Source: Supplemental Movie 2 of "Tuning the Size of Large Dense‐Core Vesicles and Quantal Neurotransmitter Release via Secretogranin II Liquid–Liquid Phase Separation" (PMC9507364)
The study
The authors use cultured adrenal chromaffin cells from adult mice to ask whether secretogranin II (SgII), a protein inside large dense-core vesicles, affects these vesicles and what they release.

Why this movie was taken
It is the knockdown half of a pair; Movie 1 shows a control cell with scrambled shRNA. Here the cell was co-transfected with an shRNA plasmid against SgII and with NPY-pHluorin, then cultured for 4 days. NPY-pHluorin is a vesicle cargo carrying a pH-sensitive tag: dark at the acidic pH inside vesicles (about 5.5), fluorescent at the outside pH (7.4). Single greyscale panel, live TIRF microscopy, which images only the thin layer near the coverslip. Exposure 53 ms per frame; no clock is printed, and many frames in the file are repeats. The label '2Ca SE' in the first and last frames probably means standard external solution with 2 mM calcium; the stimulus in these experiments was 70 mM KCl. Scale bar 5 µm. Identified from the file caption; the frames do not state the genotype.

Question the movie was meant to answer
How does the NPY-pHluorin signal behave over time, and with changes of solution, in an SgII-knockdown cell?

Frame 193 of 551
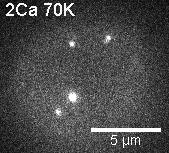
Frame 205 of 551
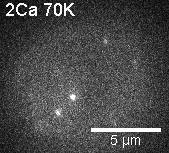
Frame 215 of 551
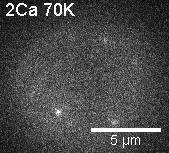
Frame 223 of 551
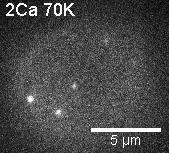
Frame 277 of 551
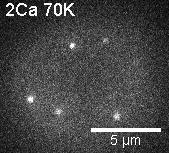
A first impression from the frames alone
Open vesicles hold or gain NPY-pHluorin signal, then lose it abruptly. The notes record these vesicles staying bright, or still brightening at the unsaturated rim, for about 0.6 s to well over 1 s, then losing most signal in about 0.1-0.2 s, sometimes via a brief compact remnant. A simple leak through a fixed pore would begin decaying once the vesicle opened. A delayed second step, such as pore widening or sudden core loosening, fits better. That is relevant to a cell lacking a granin, but the control cell also shows long-lasting signals, so no SgII effect follows. Reacidification is usually slower than these drops but is not excluded.

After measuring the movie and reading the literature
Opened vesicles stay bright, then dim quickly
In one SgII-knockdown chromaffin cell, about half of the bright vesicle-fusion events stayed lit for roughly half a second or more before dimming faster than they had dwelt; the control cell showed the same bright phase but slower dimming, and two-step release of this kind is already well described.

What ends the bright phase cannot be tested in these files: there is no acid pulse, pH-insensitive tag or pore dye, and the one indirect test, a spreading cloud at the drop, did not favour release on average.

When a dense-core vesicle fuses, its acidic interior meets the bath and NPY-pHluorin lights up. The first reader noticed that several vesicles then stay bright before going out quickly. That is really there. Spot centres are clipped, so I measured the ring around each spot. The four cited vesicles stay above 80% of maximum for 11-17 frames (0.6-0.9 s), then fall from 80% to 20% in 3-4 frames (about 0.2 s); one of the four clearly brightens until the fall. With automatic selection, 12 of 23 events dwell at least 8 frames and 11 of those 12 fall faster than they dwelt. The other 11 are shorter. None of 1,440 simulated exponential decays passed through the same clipping did this. There are no duplicated frames, and the 'compact remnant' is just a point-sized spot partway down.

The control cell has the plateau too: 12 of 19 events, 10 of 12 falling faster than they dwelt. But its falls are slower. Falls of 4 frames or less after a plateau number 7 of 12 here and 0 of 12 there, and the difference survives matching for dwell (1.59-fold, P=0.011). With one cell per condition this may be ordinary variation between cells; it shows no SgII effect.

A delayed second step is well supported in these two cells. Its nature is open. Peptide leaving through a widened pore is my slight favourite, because in insulin cells the falling phase coincides with loss of a pH-insensitive NPY tag. Against it, 13 of 18 knockdown events show no significant halo change, 3 a positive excess and 2 a negative one, while truly diffuse events are easily recognised. Three apparent control halos were neighbouring spots. Closure with reacidification, the source authors' reading of in-place events, remains nearly as likely. Core loosening cannot be separated.

The paper analyses only peak brightness and full-fusion share, but Fig S1H plots such plateaus in both genotypes; Figs 1 and 2 add no dwell analysis. The behaviour has been described and fitted before, and similar durations were measured in granin-null neurons. The finding is sound but already known; what is left is numbers from two cells and an unreplicated difference in fall time.

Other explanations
1. Pore closure with reacidification or retrieval (kiss-and-run), about 38%. For: dimming in place without an average cloud; the source paper labels in-place events kiss-and-run (Fig S1G); chromaffin pores can close 0.05-30 s after fusion (PMC13091539). Against: 0.16-0.2 s falls are fast for proton pumping (general knowledge, not measured). The slower control falls fit it more easily.
2. Delayed loosening of the core without a pore change, about 10%; inseparable here. Slow brightening in f271-300 could be core hydration or slow neutralisation.
3. Saturation hiding an immediate exponential decay: rejected for the plateau events, under 3%. Immediate decay remains possible for the 7 brief or weak events.
4. Vesicle moving out of the TIRF layer: not excluded for single events.
5. SgII-specific effect on the plateau: not supported; the control has it. On fall speed: the knockdown cell falls faster (median 4 vs 9 frames, P=0.002; 1.59-fold at matched dwell, permutation P=0.011), but this is 1 cell against 1 cell with non-independent events, so it may be ordinary cell-to-cell variation.

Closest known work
Nearest opened: PMC4474633 (Ins1 cells). Same NPY-fluorescent-protein flash then loss, fitted with separate fusion and release times; two-colour imaging shows the falling phase is cargo release. It cites Barg et al. 2002 Neuron, 'Delay between fusion pore opening and peptide release from large dense-core vesicles in neuroendocrine cells' (title seen only as a reference, not opened).
PMC6557626 (opened; beta cells): flash events up to several seconds before rapid loss, release times fitted with a discontinuous function; pore behaviour controlled by Epac2, amisyn and dynamin.
PMC5814729 (opened; CgA/B-null neurons): NPY-pHluorin event durations from under 1 s to over 10 s, unchanged without two granins; transient events attributed to release or kiss-and-run with reacidification.
PMC13091539 (opened; chromaffin cells): close-, stay- and shrink-fusion with different probes.
Left as new: only dwell and fall numbers for mouse chromaffin NPY-pHluorin in these two cells, and an unreplicated knockdown/control difference in fall time.

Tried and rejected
Censored Gaussian fits for true peak height: poorly determined at saturation, not used. Checks failed on code errors; redone. Halo test: three control events gave z 6-9. All are neighbour contamination: y43 x71 and y39 x78 overlap each other, and for y32 x115 the excess sits in one quadrant (53.7 against 16-21), where a separate spot is lit at y24 x105. Control events also gave z -2.8 and -3.8, so this test is noisy. Hand-picked lists were replaced by automatic ones: the dwell difference vanished (P=0.019 to 0.23); the fall difference weakened (P=0.0004 to 0.002) but survived matching for dwell (P=0.011). My earlier idea that fall differences merely reflect event length is therefore not upheld. My first draft's count of 11 events with BIC gain 42-183 was wrong; it is 10, with one more at 36.

